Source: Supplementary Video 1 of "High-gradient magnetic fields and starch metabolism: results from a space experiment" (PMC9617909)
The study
The authors grew Brassica rapa seedlings in the dark in weightlessness on a Space-X resupply mission, in chambers with or without magnets, and compared them with static and clinorotated ground controls. They examined root orientation, amyloplast size and transcription of 16 genes.

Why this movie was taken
It documents root growth in a high-gradient magnetic field in space. The label "y5" fits the imaged magnet chamber MFC-A (sequences called Y), position 5. Each compartment holds a seed cassette, two pieces of activated charcoal cloth and two ferromagnetic steel wedges (equilateral triangular cross section, 6 mm high) that create the field gradient. Single greyscale view through a window, lit by one infrared LED (750–800 nm) only during imaging; no fluorescent marker. The second printed line is probably temperature; the third is a clock whose first digits are partly hidden. Images were acquired every 2 min; the interval between movie frames is not stated. Seeds were watered in orbit and the experiment ran about 48 h. No scale bar.

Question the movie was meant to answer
How does a root emerging from the cassette grow near a wedge, and does its direction change, when and which way?

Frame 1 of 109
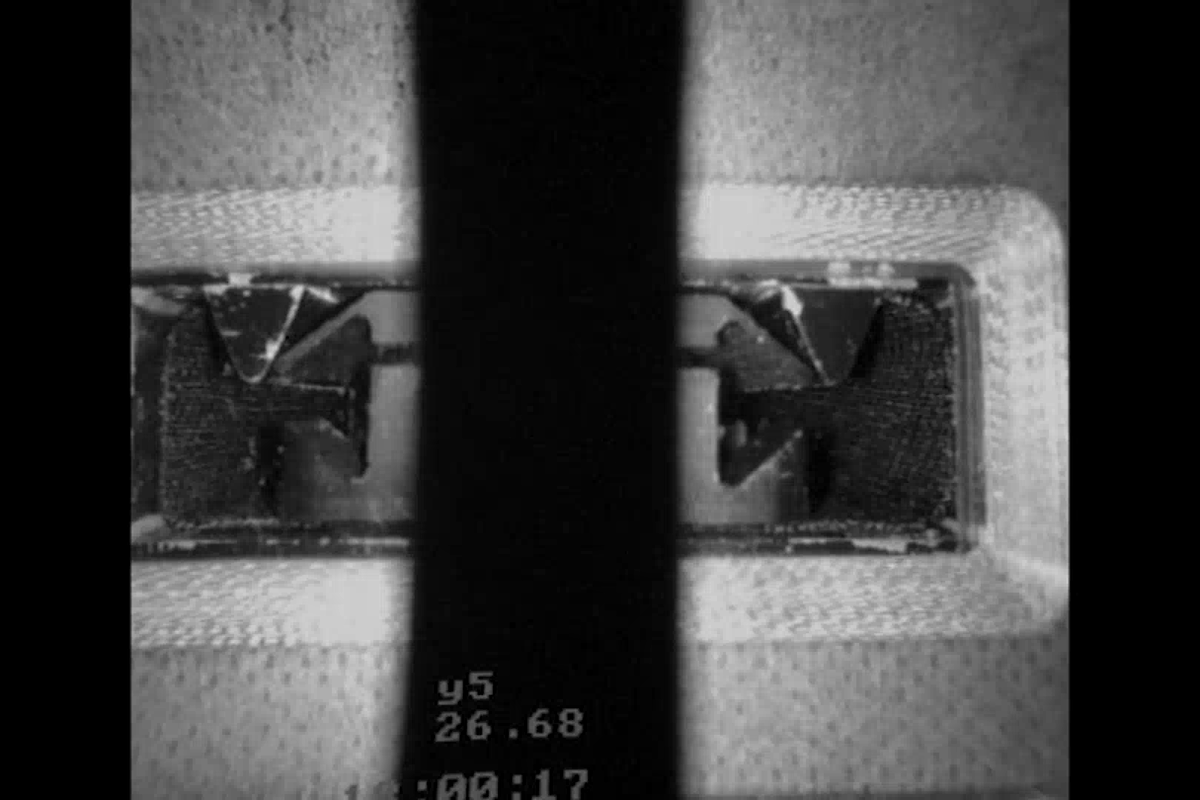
The system is a germinating Brassica rapa seedling and, above all, the gravity-sensing tip of its root. Water uptake restarts metabolism and cell expansion, pushing the radicle out of the seed; division in the apical meristem and elongation just behind it then drive the tip forward. In the root cap, columella cells hold dense, starch-filled amyloplasts. On Earth these sediment, and their position redirects auxin to one flank, so that unequal elongation bends the root. In weightlessness they have no weight to make them settle. Starch is more diamagnetic than cytoplasm, however, so the steep field gradient near a magnetized wedge should push amyloplasts toward weaker field. In ground-based work on other species, roots curved away from such wedges. The experiment asks whether this force can substitute for gravity when gravity is absent.

At this point I cannot identify a root in the open space between the cassette and either wedge tip, against the dark charcoal cloth. The partly hidden hour begins with a 1, so if the clock counts from watering the seed has been wet for at least ten hours. It may be completing imbibition, or its radicle may already be out but hidden in the cassette; the frame cannot distinguish these from failure to germinate. The seedlings grow in darkness, and the brief infrared illumination should give little phototropic cue. Amyloplasts are not resolved, so any response must be read from the root's path.

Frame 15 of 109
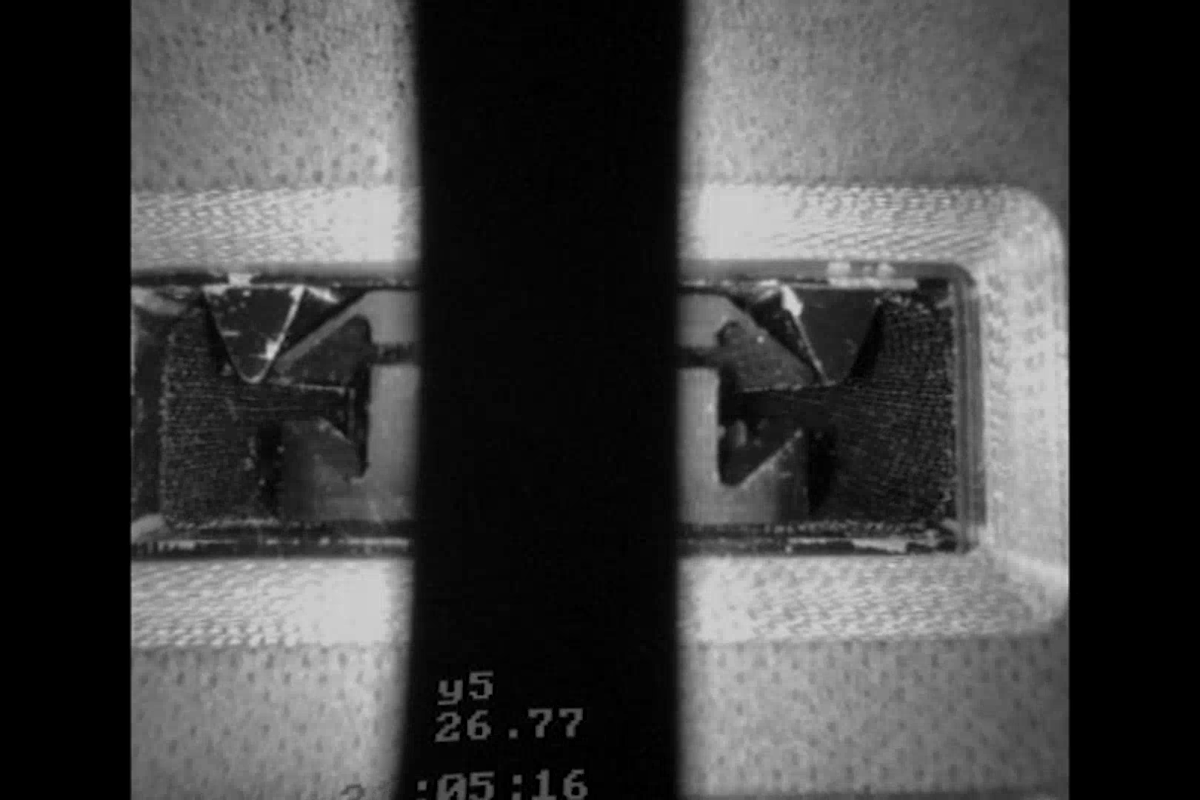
The seedling is still in its hidden phase: about three hours pass on the printed clock, yet I cannot trace a root entering the gap between either cassette and its wedge. The faint streak ahead of one cassette runs along the cloth's weave and is too indistinct to call a root. The objects in the cassette mouths keep their outline, so nothing here establishes germination.

The hour's first digit changes from 1 to 2 two hours into the movie, so the clock opened at 18:00 and now reads about 21:05. If it counts from watering, the embryo may well have pushed its radicle through the seed coat already: in other Brassica rapa lines half the seeds had done so after roughly 15 to 22 hours at 21 degrees (PMC4664704). The radicle would then be loosening its cell walls and elongating inside the cassette. The second printed line, if it is temperature, stays near 26.7, warm enough that cold is unlikely to explain the delay. Since the gradient weakens steeply with distance from the wedge, a tip still inside the cassette probably feels little magnetic force on its amyloplasts. Its response cannot yet be judged.

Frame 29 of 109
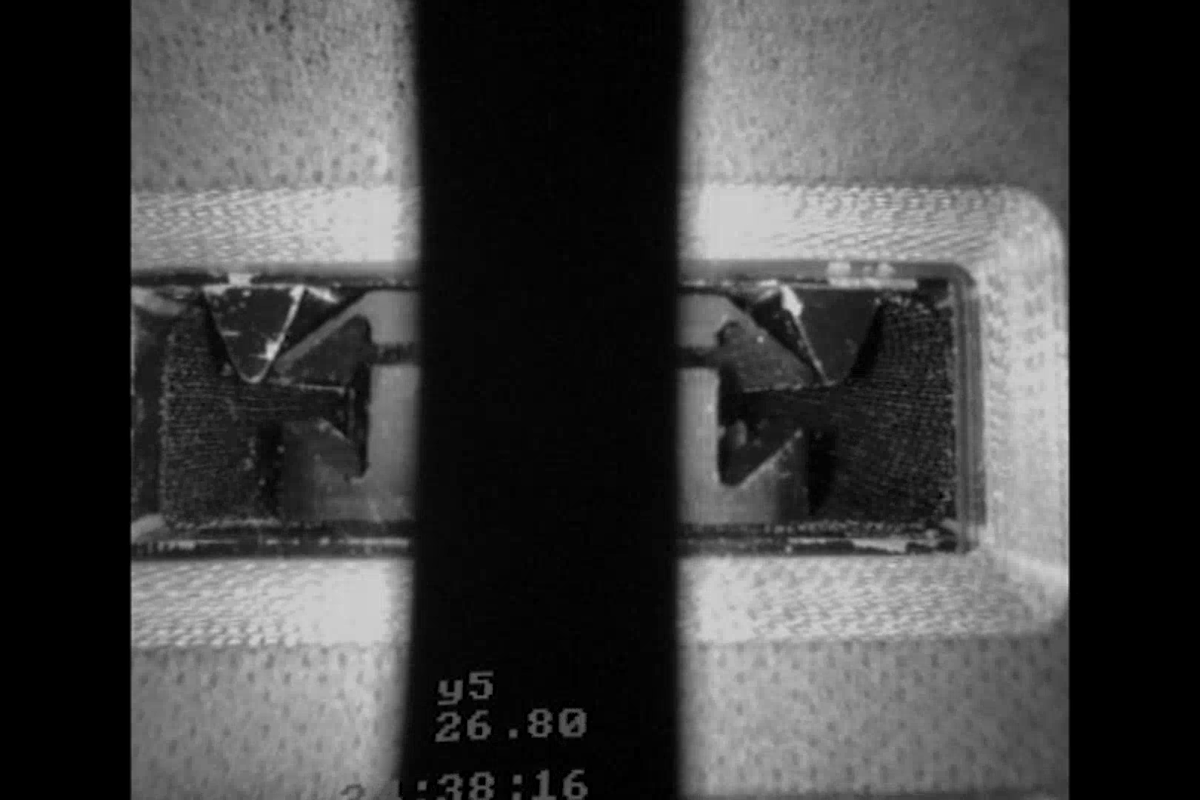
The seedling still shows no visible root growth. About three and a half more hours pass on the printed clock, and neither cassette puts a root into the open space near its wedge. Young Brassica roots grown at similar temperatures typically elongate by several tenths of a millimetre per hour or more once established. Against a wedge 6 mm high, such a root crossing the gap should have moved noticeably. The absence of advance therefore argues against an actively elongating tip there, though not against a radicle growing inside the cassette.

The hour now passes 24 without rolling over, so the clock counts elapsed time, about 24.6 hours here. If it started at watering, germination inside the cassette is likely and the radicle is probably covering the distance to the opening; slow germination remains possible. The faint streak ahead of one cassette neither lengthens nor bends, which strengthens its reading as cloth. The small pale oval body in the other cassette's mouth also keeps its size and outline. It could be a seed or a water droplet, but nothing sprouts from it. No magnetic response can be scored yet.

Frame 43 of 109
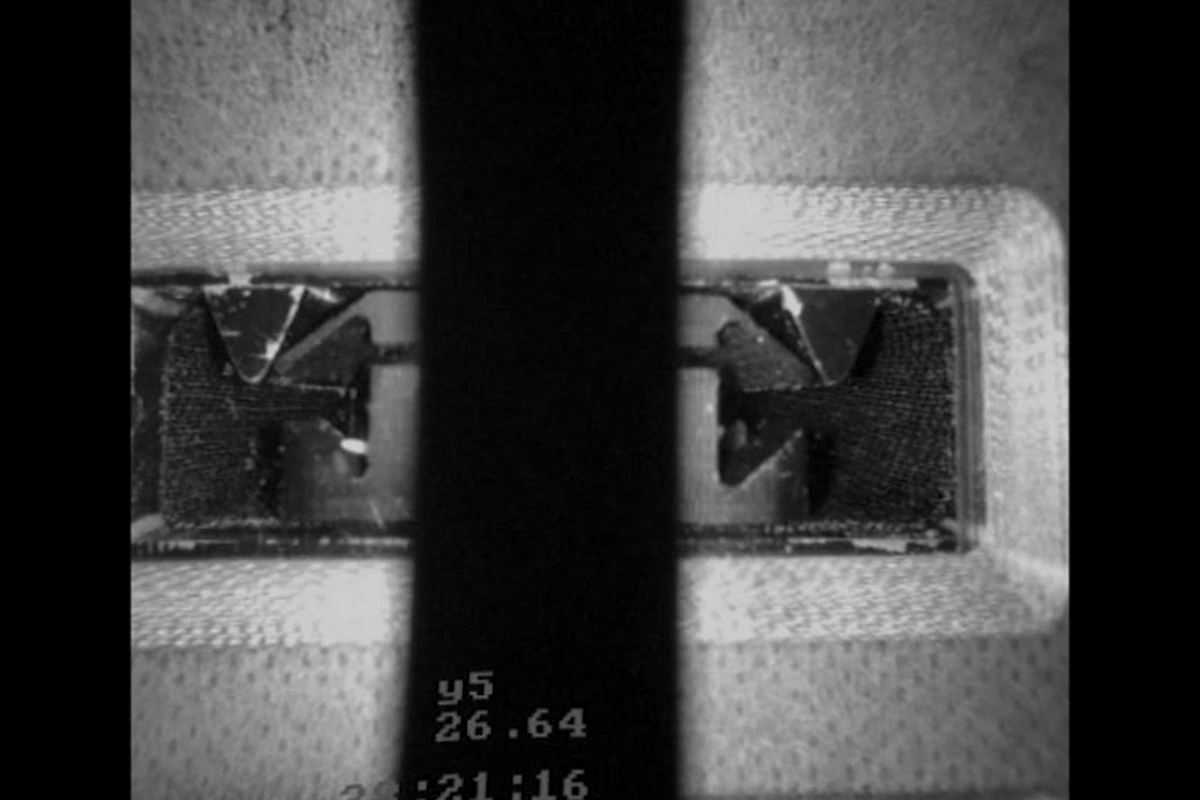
One seed has germinated: its radicle has broken out of the cassette and is elongating into the recess that opens toward the wedge. About 3.7 hours pass on the clock. Nothing shows at the cassette wall for roughly the first two-thirds, then a small bright tip appears near 27 elapsed hours and becomes a stubby, blunt organ within about 80 minutes. Its steady lengthening away from the wall argues against a water droplet. Judged against the 6 mm wedge, about 1.4 mm is now exposed, implying roughly 0.8 to 1 mm per hour. Such early extension is probably driven mainly by water uptake into cells whose walls have loosened, with meristem divisions adding new cells.

The root is nearly straight, pointing outward with only a slight tilt of about 10 degrees toward the wedge's side. That probably reflects seed orientation and the exit path: its tip is still about a wedge height from the wedge point, where magnetic force on amyloplasts should be weak. The other cassette still shows no root.

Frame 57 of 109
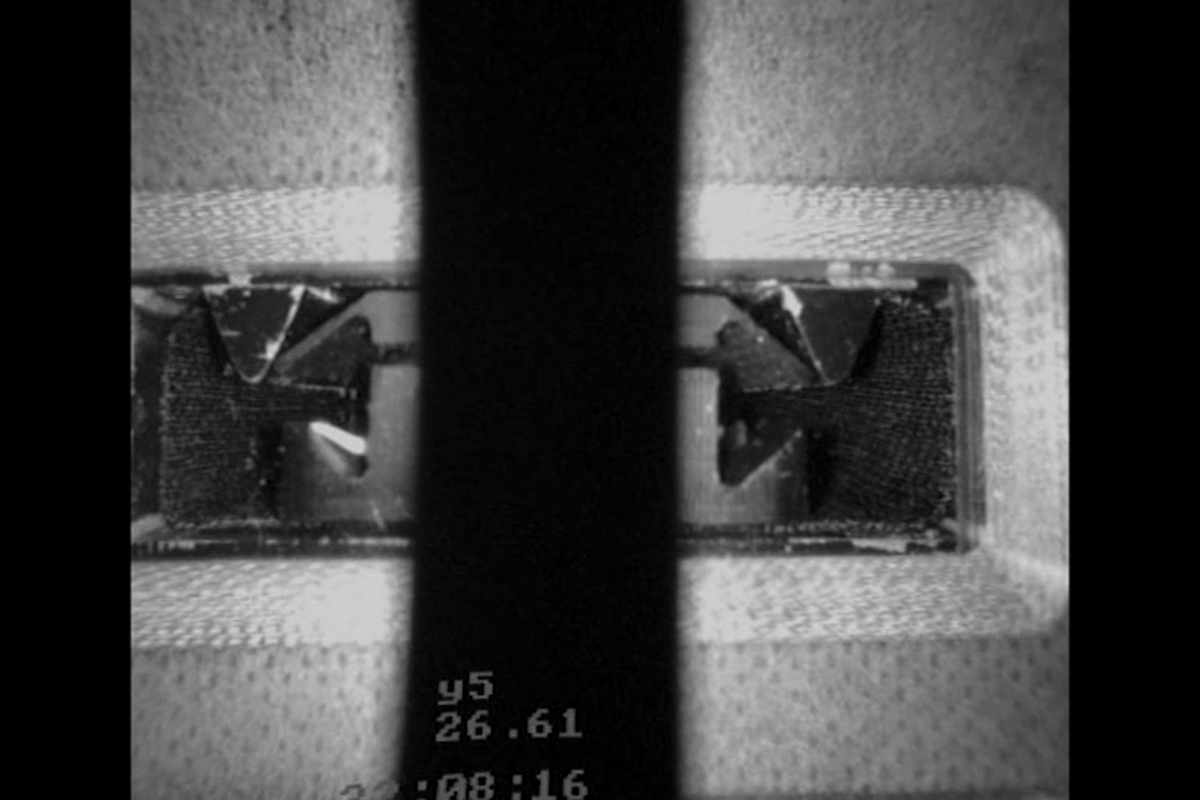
The germinated root keeps elongating toward the wedge, more than doubling its exposed length from about 1.4 to 3.5 mm (using the 6 mm wedge as the ruler) over 3.8 hours on the clock. That is a steady 0.6 mm per hour in projection, slower than just after emergence. Growth toward or away from the camera would be missed. Advance is probably now driven by a sustained elongation zone behind the tip, supplied by the meristem.

The axis has tilted further toward the wedge's side, from about 10 to just over 20 degrees. It holds its course for the first hour, swings during the middle of the interval and then steadies. The newest tissue leads the swing by about five degrees, which suggests mild unequal elongation, but the oldest exposed part rotates too. A base pivoting as the seed shifts, or contact with the cassette, therefore probably contributes. Repulsion from the wedge is not visible: the tip is still about 4.5 mm from its point, where the force on amyloplasts is probably weak. The paler streak beside the root looks like its reflection or shadow, not a second root. The other cassette remains without a root.

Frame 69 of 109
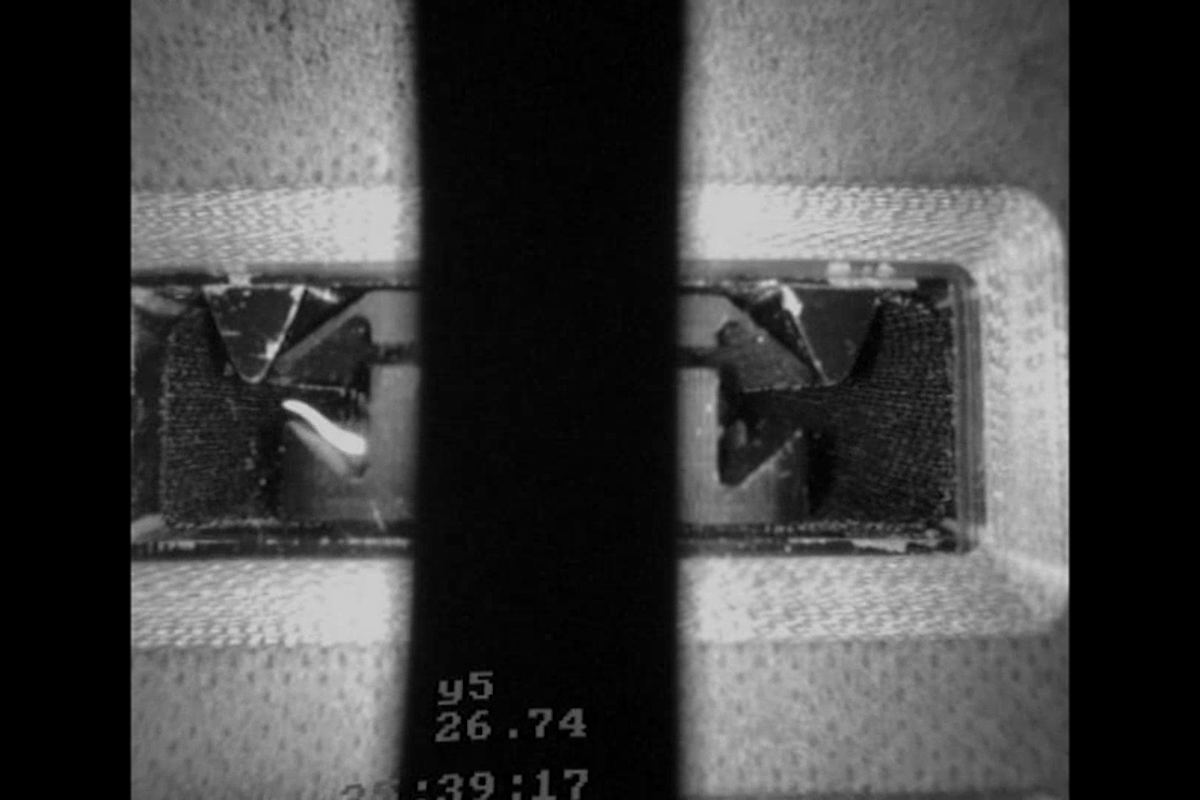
The root is now steering as it elongates, and its straight axis has become a shallow S. Over 3.5 hours its exposed length rises from about 3.5 to 5.8 mm, roughly 0.65 mm per hour in projection, so the elongation zone is working at least as fast as before. The middle of the root steepens toward the wedge's side from about 25 to 45 degrees, while the part nearest the cassette flattens. The apex first steepens slightly, to nearly 30 degrees, then flattens to about 15 from about halfway through the interval. It now heads more nearly straight out from the cassette and below the line to the wedge point, although the steepening behind it still carries it closer.

The late flattening has the direction expected if displaced amyloplasts redirect auxin and make the wedge-side flank elongate faster. Yet the tip is still about 2.3 mm from the wedge point, where the force is probably modest. Self-straightening after the first bend, nutation, moisture or contact could also explain it. The bend toward the wedge is not predicted by magnetic repulsion; a base that flattens while the middle steepens could reflect the root being pushed or pivoting in the cassette mouth. The pale streak lengthens in step with the root, supporting a reflection or shadow. The other cassette still shows no root.

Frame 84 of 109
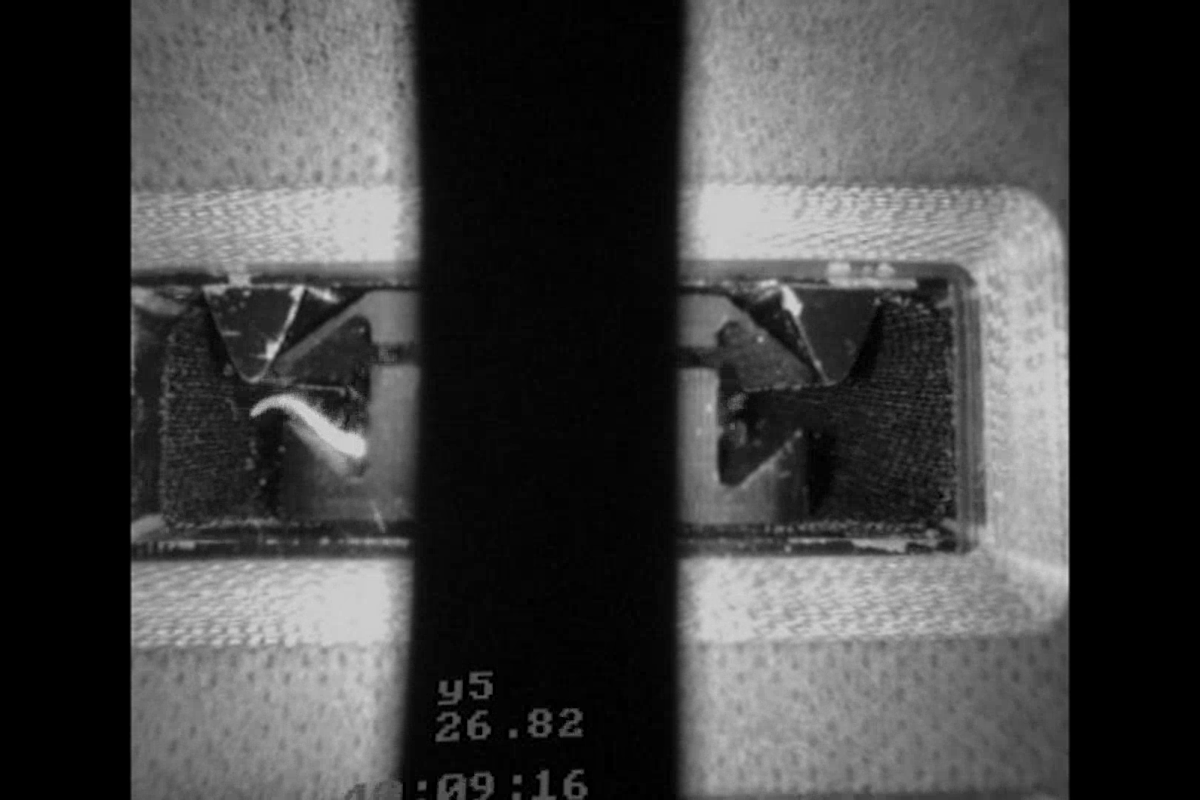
The root is now curving decisively away from the wedge, the direction expected if field-displaced amyloplasts redirect auxin in the cap and growth is slower on the flank facing away. Over 4.5 hours the tip first continues toward the wedge, then flattens and begins to hook away at roughly 1.2 mm from its point. Elongation drops to about 0.25 mm per hour for an hour and a half, then recovers to about 0.8 in the last hour as the hook sharpens. The tip ends about 2 mm from the wedge point, heading about 35 degrees away from the cassette's outward direction. The root gains just over 2 mm overall.

The root does not visibly touch the wedge, staying about 1 mm clear in projection. Its crest, however, comes to lie only about 0.4 mm from a thin edge that runs between wedge and cassette. A slowing followed by a turn also fits obstacle avoidance, which in Arabidopsis likewise bends roots through auxin asymmetry (PMC6972528). Growth out of the image plane could also explain the slowing. Self-straightening, which I raised earlier, fits less well because the apex has gone past straight. Nutation or moisture remain possible, and this movie has no magnet-free comparison.

Closer to the base, a fuzzy fringe appears, probably root hairs growing out where cells have stopped elongating. At the other cassette a pale, granular patch swells from the wall to about 1 mm. It could be moisture, root hairs or part of a hidden seedling, but it has no root outline.

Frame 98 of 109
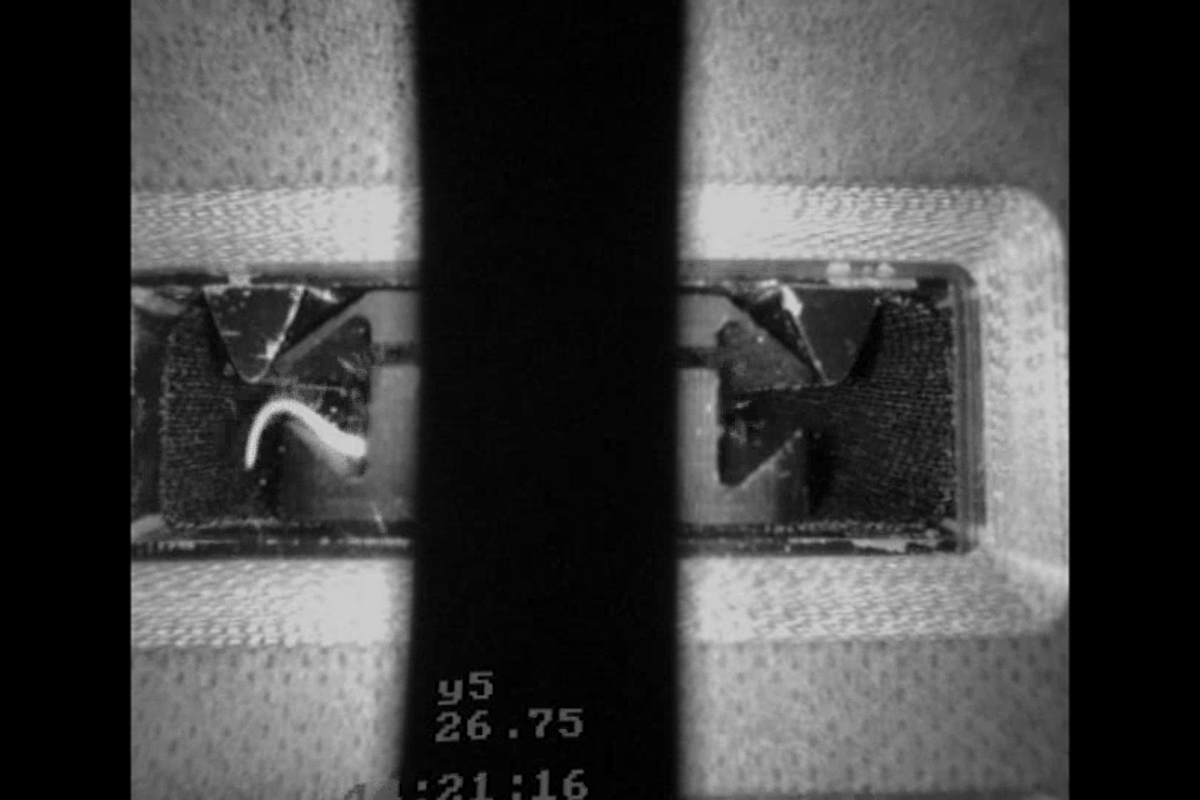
The root has completed its turn and now grows almost directly away from the wedge. Over 4.2 hours its apex swings from about 35 degrees away from the cassette's outward direction to roughly 80. Most of this turn is over in the first two hours. The tip ends about 5 mm from the wedge point, and new growth is nearly straight. The crest of the arch hardly moves and its tissue stops changing angle after about two hours, so the curvature is probably locked into cells that have finished elongating.

A tip aligned with the gradient and entering weaker field should lose its sideways pull on amyloplasts, so auxin would even out between the flanks. This fits magnetic repulsion better than nutation, as the root does not swing back, but contact or moisture remain possible.

Elongation along the root falls from about 0.9 to 0.3 mm per hour; early on the tip moves faster still because the bending root swings it. The slowing could be real, or reflect contact or growth out of the image plane. The fringe toward the wedge lengthens and shows fine parallel strands, supporting root hairs; its bright specks may be droplets. At the other cassette the granular patch collapses early in the interval to faint strands, and a thin bright strand appears by the end. No root can be traced there.

